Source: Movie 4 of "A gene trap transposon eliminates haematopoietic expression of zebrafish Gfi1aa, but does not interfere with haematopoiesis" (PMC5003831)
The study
The authors use a gene trap line, qmc551, in which GFP is driven by the gfi1aa promoter, to follow blood cells and endothelial cells of the dorsal aorta in zebrafish embryos, and test what gfi1aa does in blood formation.

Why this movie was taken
It is a supporting movie made without the gene trap line, for comparison with the qmc551 timelapses. It shows the trunk of a live flk1/kdrl:gfp;csl:cer double transgenic embryo, with no treatment mentioned. Green is flk1/kdrl:gfp, an endothelial reporter; blue/cyan is csl:cer (printed "cls:cer" on the frames), a Notch reporter that marks arterial endothelial cells. Single panel, anterior left, dorsal up; the dorsal aorta lies above the vein, with mesenchyme in the region between them. Single 1.5 µm confocal optical sections, one every 3 min, starting from 48 hours post fertilization. A clock is printed bottom right and a scale bar, apparently 10 µm, bottom left. The file opens with a title card; coloured circles added by the authors mark individual cells.

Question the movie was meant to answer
What do individual labelled cells in and around the dorsal aorta and vein do over time, in position, shape and colour?

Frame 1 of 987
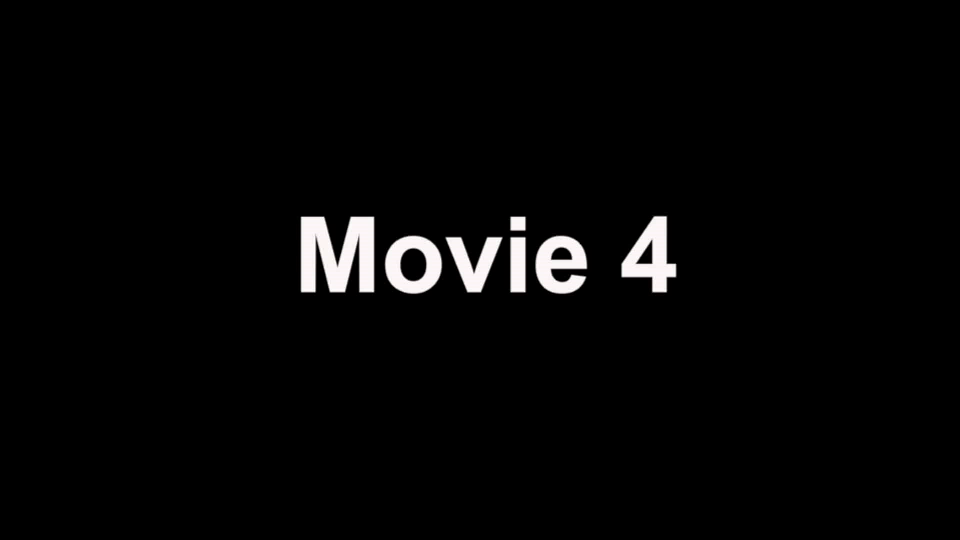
The system is the trunk vasculature of a living zebrafish embryo at two days of development, when the dorsal aorta both carries blood and makes blood stem cells. A single layer of endothelial cells lines the aorta, with the vein below it and a thin strip of mesenchyme between them. In other zebrafish work, Notch signalling maintains arterial identity and helps specify haemogenic cells in the aortic floor. These cells bend out of the wall, round up and leave singly into the mesenchyme, the endothelial-to-haematopoietic transition; many then enter the vein and travel to the caudal haematopoietic tissue.

Two reporters will follow this population: kdrl:GFP reports endothelial origin, and csl:cerulean reports Notch activity, so aortic cells should carry both and venous cells mainly GFP. Because fluorescent proteins persist, a cell that has left the wall could stay labelled for hours after its promoter shuts down, making its history traceable. Without the gfi1aa trap, this embryo offers a comparison for how labelled cells behave, whether they stay in the wall, emerge, migrate or change signal.

The opening frame is only a title card, so it shows no cells and says nothing yet about the embryo's state.

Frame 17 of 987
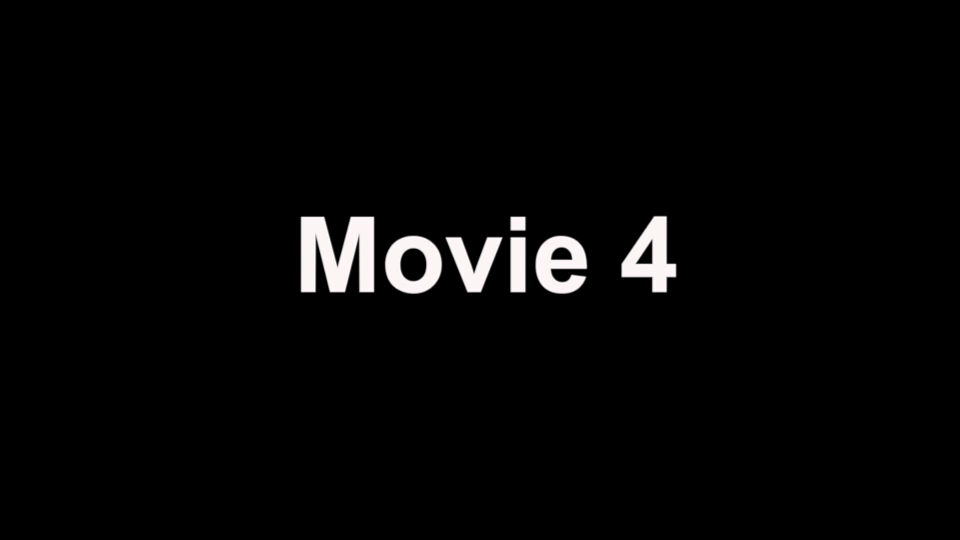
The aorta, vein and mesenchyme are still out of view, because the title card runs through this whole interval. No developmental time has been recorded, so the embryo's starting state at 48 hours remains unknown, and the stretch cannot be read as quiet behaviour by the vessels or their cells.

One point will matter once the tissue appears. The movie follows a single thin optical section, about 1.5 µm deep, while an endothelial or newly emerged blood cell is several micrometres across. A cell that dims or vanishes may therefore have slipped out of the plane or entered the circulation, without having switched off kdrl:GFP or the Notch reporter. Loss of one reporter while the other stays bright in the same cell would be better evidence for a real change in expression.

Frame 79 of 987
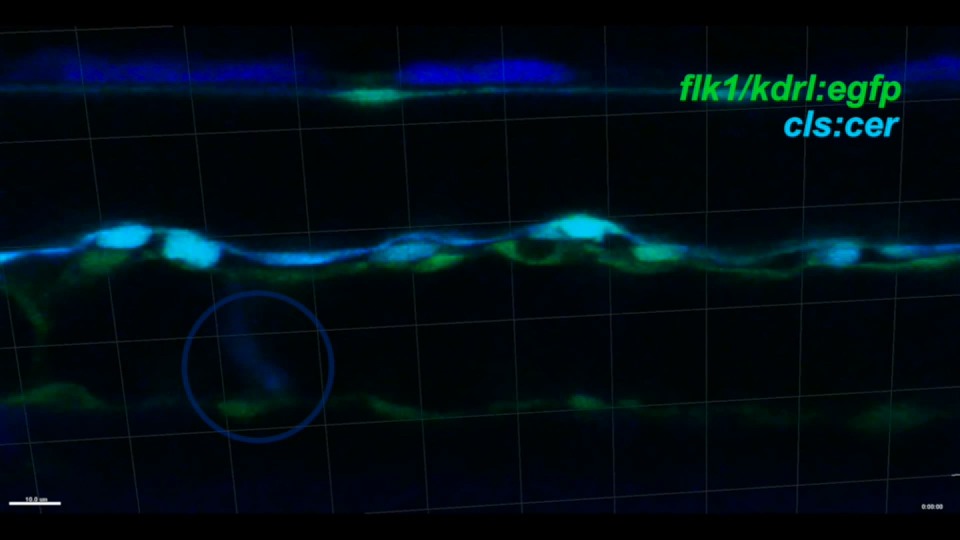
At 48 hours, the clock's zero, the aorta already shows a strong Notch-reporter difference from the vein. Its thin roof and floor enclose a wide lumen, and the floor carries the brightest csl:cerulean. Just beneath, the roof of the vein is mainly kdrl:GFP-positive, as is the venous floor, fitting arterial and venous identities. The two vessels nearly touch, with only narrow pockets of mesenchyme between them.

Several floor cells are thick and strongly positive for both reporters, while their neighbours are stretched flat. They could be haemogenic cells preparing to leave, but a flat endothelial cell also thickens around its nucleus, so only later movement can decide.

The authors circle a faint, elongated cerulean-positive object with little GFP, apparently within the vein lumen. It may be an aorta-derived cell retaining reporter protein, but its exit was not seen. With no time elapsed, this is a baseline, not evidence of behaviour.

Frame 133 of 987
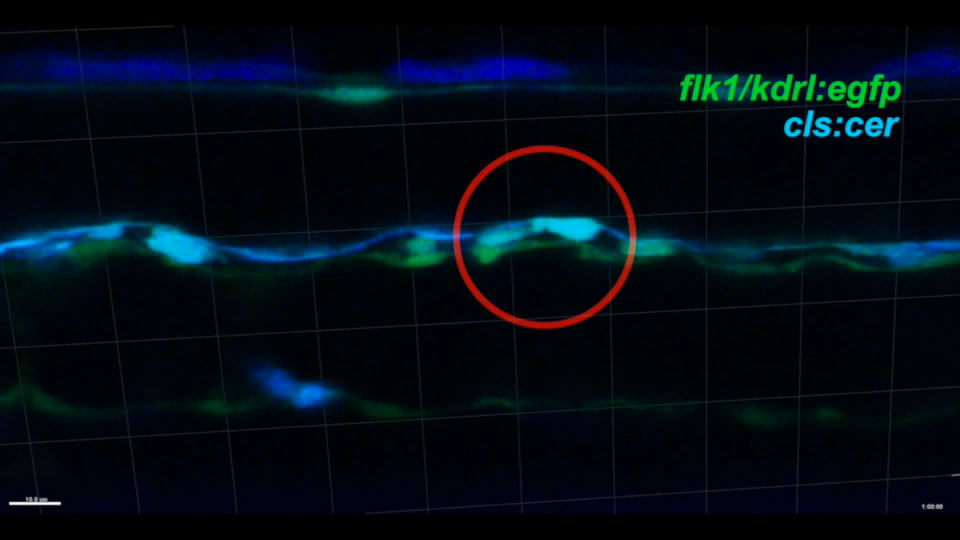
The cerulean-positive cell in the vein behaves as if it were anchored to the venous wall and not circulating. For about 50 minutes it stays as a smeared, GFP-poor shape near the floor, its free end swaying on the anterior side. Venous blood flows toward the heart, so this fits a tethered cell streaming downstream and blurring. A bright spot then appears at its posterior end, and by 1 h the cell is compact and much brighter, lying against the floor slightly farther back. It has probably settled, or crept along the endothelium into sharper focus; the brightening need not mean new Notch signalling. Its origin remains unseen.

In the aortic floor, the cell now circled remains strongly double-positive, but its arched luminal surface has flattened. That could be early bending toward the mesenchyme, though it has not left the wall. Farther anterior, one of two thick floor cells thins while its neighbour stays plump, through spreading or loss from the section.

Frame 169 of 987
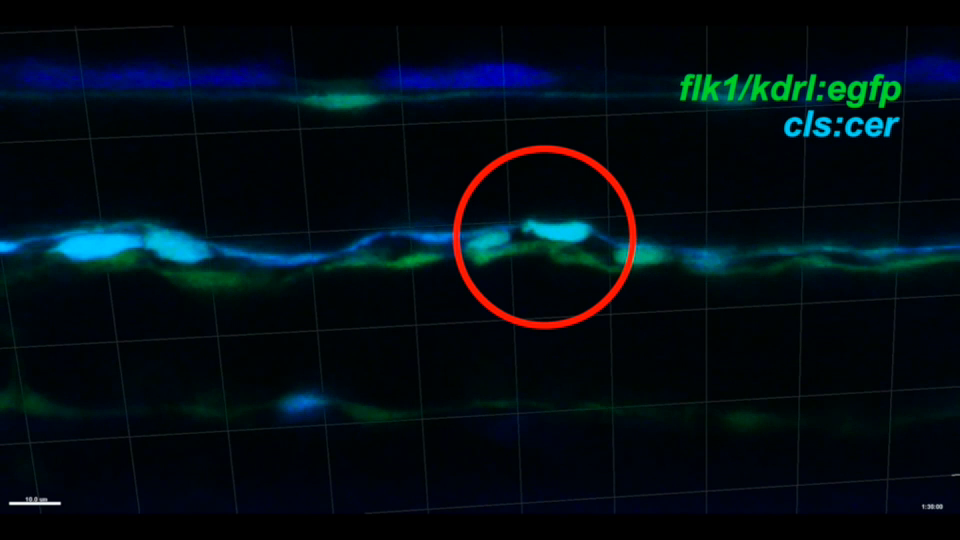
The anterior aortic floor now looks like a site where labelled cells sit and move just outside the wall. A strongly double-positive cell appears below the thin aortic lining at about 1 h 10 min and fills the pocket above the venous roof within minutes. That is too quick for new reporter synthesis, so it probably moved into the section; the earlier thinning there may likewise have been loss from the plane, not spreading. Its plump neighbour pushes a short process toward the vein, then loses it from view by 1 h 30 min, perhaps probing the mesenchyme.

The circled cell stays in the floor but shortens, and its luminal face dips slightly. This fits contraction early in emergence, though no exit is visible.

The cerulean-positive cell in the vein loses its free anterior end, briefly extends a process below the venous floor, then looks smaller. It may be spreading on or crossing the endothelium, or leaving the section.

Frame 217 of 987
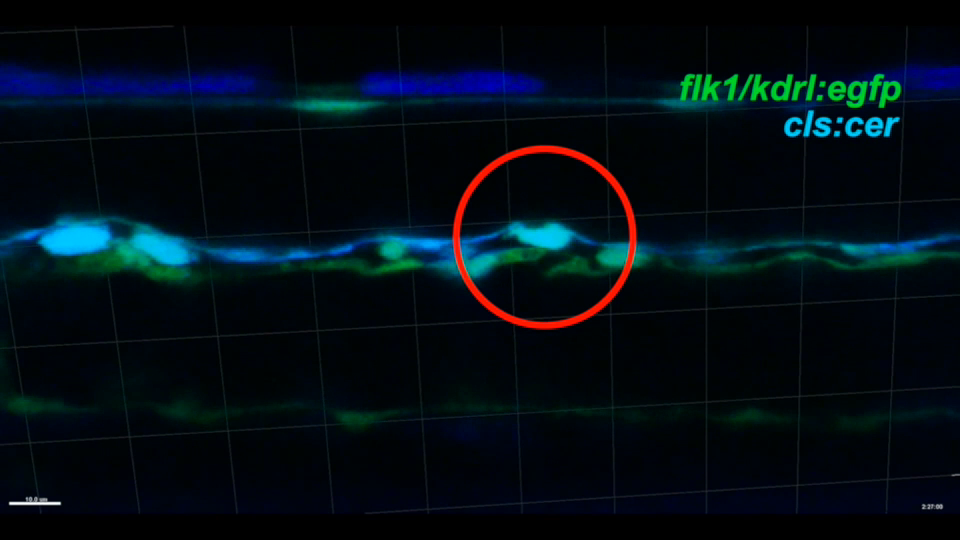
The circled floor cell is probably taking the bent shape expected early in endothelial-to-haematopoietic transition. Its anterior edge tips up toward the aortic lumen while its body thickens and sags toward the vein, and by 2 h 27 min it is shorter and plumper but still continuous with the floor. In other zebrafish work, circumferential actomyosin contraction drives such bending (PMC6105311). Just anterior to it, a paler double-positive cell slips ventrally and about 7 µm anteriorly between about 2 h 6 min and 2 h 15 min, coming to lie between two GFP-positive cells of the venous roof; it is probably crawling through the mesenchyme.

Farther anterior, both bright cells lie beneath a thin aortic lining, supporting a sub-aortic position. They pull apart, the front one briefly rounding up before lengthening again, while the rear one keeps a lobe toward the vein from about 1 h 48 min. These shape changes suggest motile cells, not cells held in an endothelial sheet.

The cerulean-positive cell on the venous floor fades over about half an hour and is gone by 2 h 6 min, more likely by leaving the section than by losing stable reporter.

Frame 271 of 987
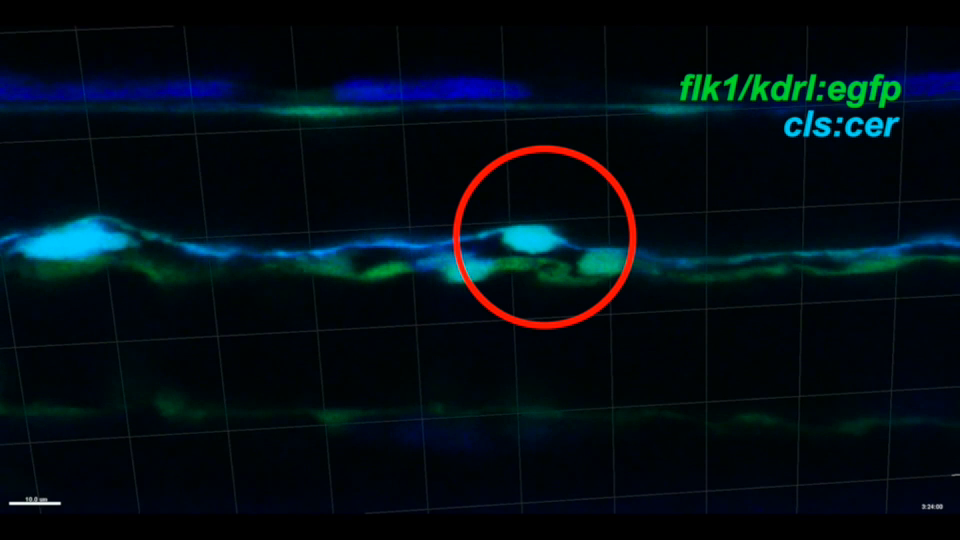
The circled floor cell is rounding up, the next step expected in endothelial-to-haematopoietic transition. Its ragged, cupped luminal edge gathers into a single knob within about 20 minutes, and from roughly 2 h 57 min it is a smooth, plump oval. Thin Notch-reporter-positive strands still join it to the floor on both sides, and dark spaces separate much of it from the venous roof. It has therefore not visibly detached, and the ventral sag noted earlier has not progressed to exit. Neighbouring endothelial cells are probably drawing together around it. Just posterior, a double-positive cell against the venous roof looks larger, probably by moving into the section.

Farther anterior, the front sub-aortic cell stretches backward until it touches the rear one by about 2 h 57 min. Around 3 h 12 min only one elongated mass remains, leaving an empty pocket beneath an intact aortic lining. The rear cell probably slid alongside its partner or out of plane within the mesenchyme; fusion is unlikely, and entry into the vein was not seen.

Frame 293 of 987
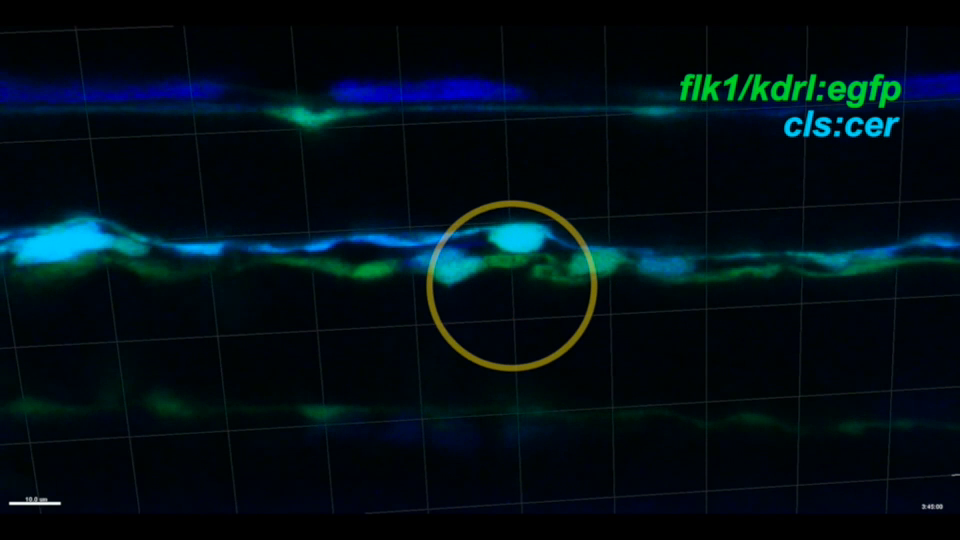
The cell rounding up in the aortic floor is settling deeper within the wall but has not left it. Between 3 h 24 min and 3 h 45 min it grows slightly fuller on its ventral side, while the thin Notch-reporter-positive strands on either side still meet it, so it is probably still held by junctions with its neighbours.

More activity comes from the cells already beneath the aorta. The double-positive cell just anterior sharpens and, by about 3 h 42 min, presses a blunt lobe ventrally into the venous roof. The lobe could be the start of intravasation, but no crossing is visible. The GFP-positive venous roof between the sub-aortic cells changes its folds and briefly encloses a dark gap, perhaps as endothelium remodels around them.

Farther posterior, a cell with strong Notch-reporter signal and little GFP appears between the vessels at 3 h 45 min. It comes up within a few minutes, so it probably moved into the section.

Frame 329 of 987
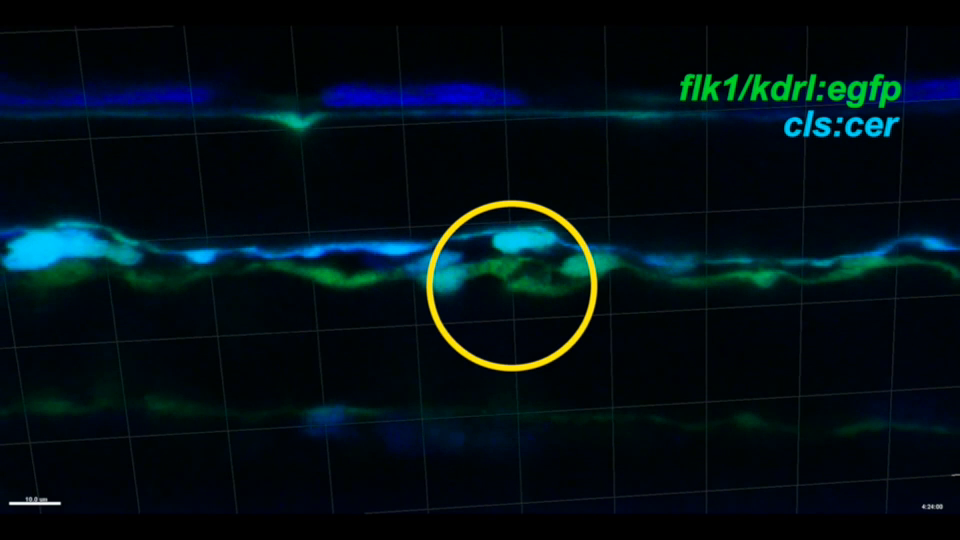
The rounded aortic-floor cell may be starting to separate from the wall. It stays plump until about 4 h 18 min, with its ventral side bulging briefly, then flattens by 4 h 24 min. A thin Notch-reporter-positive lining now appears to pass over its luminal side, as expected if neighbouring endothelial cells close above it. A shift of section could look similar, and detachment is not yet established.

The opposite wall moves too. A double-positive cell of the aortic roof buckles into the lumen as a sharp V about 3 µm deep within minutes of 3 h 45 min, holds it to about 4 h 18 min, and is easing back by 4 h 24 min. No cell leaves, so this was a transient fold; its cause is not visible.

The double-positive cell anterior to the floor cell eases its lobe back, then pushes it out again as a rounder bulge toward the venous lumen. This suggests probing, since no cell has come free. Just posterior, GFP-positive venous endothelium sags into a fold around a small dark space.

A Notch-reporter-positive, GFP-poor cell appears below the venous floor around 3 h 51 min, reaches the floor within about 10 minutes, then dims. The posterior intervessel cell is gone within minutes, supporting passage through the section.

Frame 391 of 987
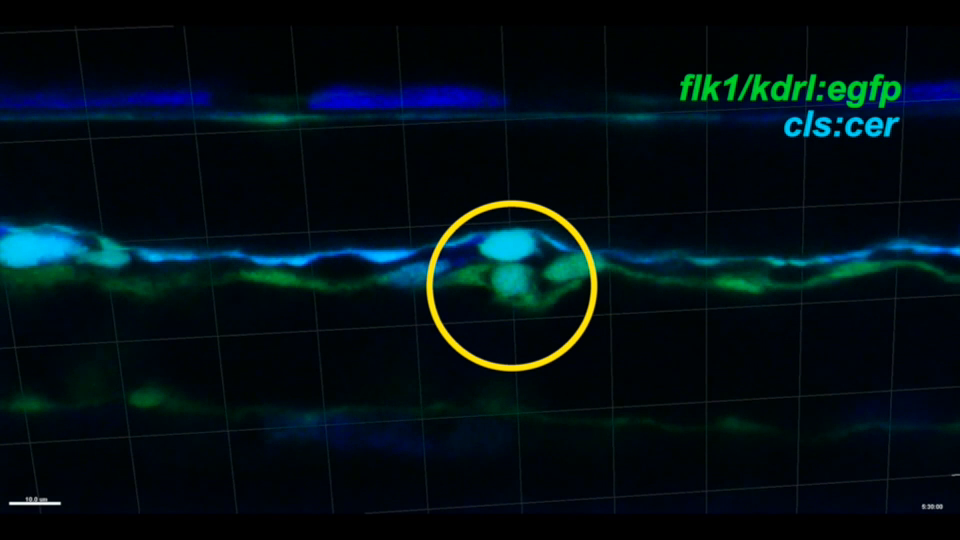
The double-positive cell anterior to the rounded floor cell is migrating through the mesenchyme, not entering the vein where it had been probing. It withdraws its ventral lobe by about 4 h 45 min, stretches posteriorly and slides roughly 12 µm along the venous roof, mostly within 25 minutes. It moves into the space that folding venous endothelium had already formed beneath the floor cell: a GFP-lined cavity a few micrometres across is visible there until about 5 h, and the cell fills it and rounds up by about 5 h 10 min. The cup therefore preceded its occupant, although oblique passage through the section may contribute. No crossing is visible. A GFP-poor, Notch-reporter-positive cell stays behind anteriorly, so the two are distinct.

Just posterior, the GFP-rich cell balls up into a sphere about 9 µm across from about 4 h 45 min to 4 h 55 min, then becomes smaller and elongated. It could be rounding for division or shifting in the section.

The floor cell regains a plump oval shape, so its flattening at 4 h 24 min was not lasting progress toward release. Thin arterial lining still meets its luminal shoulders. A cerulean streak in the venous lumen, visible only around 4 h 33 min, is probably a labelled cell carried past during the scan.

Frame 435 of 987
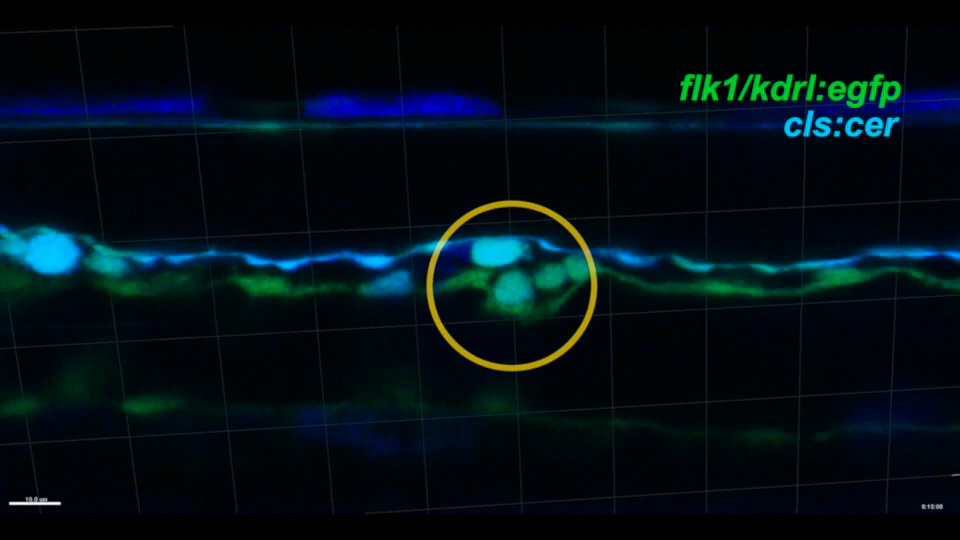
The crawling cell has paused: it stays round beneath the aortic-floor cell for the whole 45 minutes, with GFP-positive venous endothelium still cupping it. The cup neither closes nor opens, so it could be a resting niche as easily as an early step in intravasation. Just posterior, the GFP-rich body resolves into two small rounded ones by about 5 h 51 min. After its earlier rounding, division is plausible, but no cleavage is seen and a neighbour shifting through the section remains possible.

In the vein, a faint double-positive body hangs from the venous roof farther anterior on a thin labelled strand, lengthening from about 5 h 45 min. By 6 h 6–6 h 9 min it is a small, compact, brighter body at the strand's tip; at 6 h 12 min it lies slightly anterior, downstream, without the strand, and then vanishes. This fits a cell tethered to the roof that breaks free into flow, though its entry was not seen.

The floor cell becomes blockier, with its top flush beneath a thin arterial lining that continues on both sides, suggesting it is being covered. The GFP-poor cell anterior to the cluster withdraws its posterior end by 6 h 15 min. Far anterior, the elongated sub-aortic mass rounds into a sphere in the last 10 minutes, between bouts of migration or before division.

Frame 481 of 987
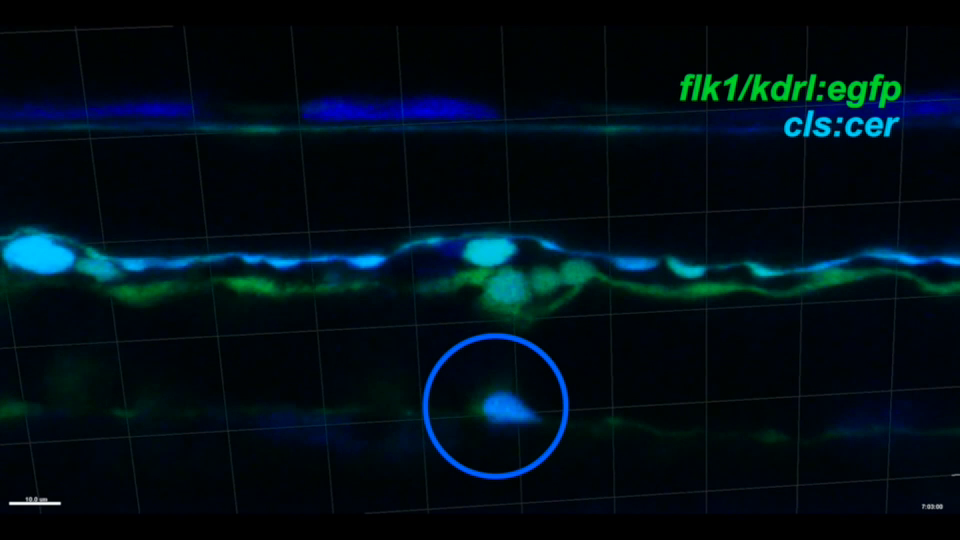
A cell with strong Notch-reporter signal and little GFP has arrived at the venous floor. Nothing is there at 6 h 48 min, a speck shows by 6 h 54 min, and by 7 h 3 min it is a full teardrop. That is too fast for new reporter synthesis, so it moved into the section, either by adhering from the blood, crossing the endothelium or creeping sideways. Its tapered end points posteriorly, upstream, which would fit a cell held by a tether or trailing tail. Its aortic origin is unproven.

The aortic-floor cell now hangs beneath a continuous arched arterial lining with dark spaces on both sides, strengthening the case that neighbours have closed over it, though some attachment may remain. The round cell below stays cupped by venous endothelium. The GFP-poor cell anterior to them stretches posteriorly again, shortens by 6 h 48 min, then leaves view.

Far anterior, the sub-aortic cell stays a sphere about 9 µm across, with small surface blebs, until about 6 h 24 min; it is elongated at 6 h 27 min and two bodies lie side by side from 6 h 30 min. Rounding, blebbing and a quick split suggest division, but another cell lay beside it before it rounded, so a returning neighbour could look the same.

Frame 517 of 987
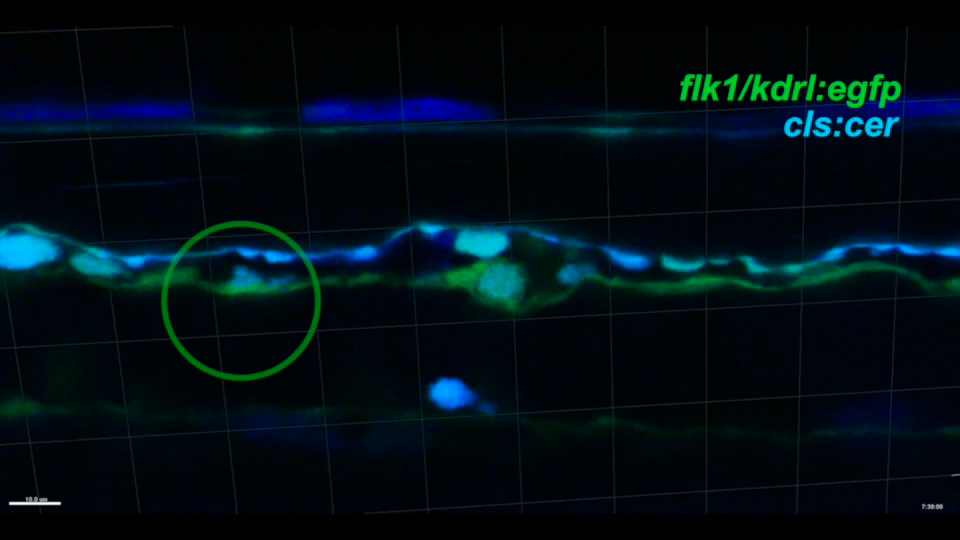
The Notch-reporter-positive, GFP-poor cell at the venous floor is moving into the vein lumen while still held from behind. It raises a dorsal lobe by 7 h 9 min, stands upright by 7 h 21 min, then leans anteriorly. By 7 h 39 min its rounded body lies about 10 µm farther anterior, above the floor, with a thin tail trailing back to it. This stepwise transfer favours late intravasation through the floor, with flow pulling the body downstream, though lift-off of an adherent cell would look similar. Release is not yet visible.

The two GFP-rich bodies beside the cupped cell crowd together, then disappear one after the other by 7 h 39 min, leaving a cavity lined by venous endothelium and a small GFP-poor body. They probably left the section; entry into blood was not seen. A double-positive streak below the venous roof at 7 h 27 min is probably a circulating cell, of unknown source.

The aortic-floor cell holds position. Anteriorly, a Notch-reporter-positive cell, newly circled, comes into view against the venous roof, possibly the GFP-poor cell seen earlier.

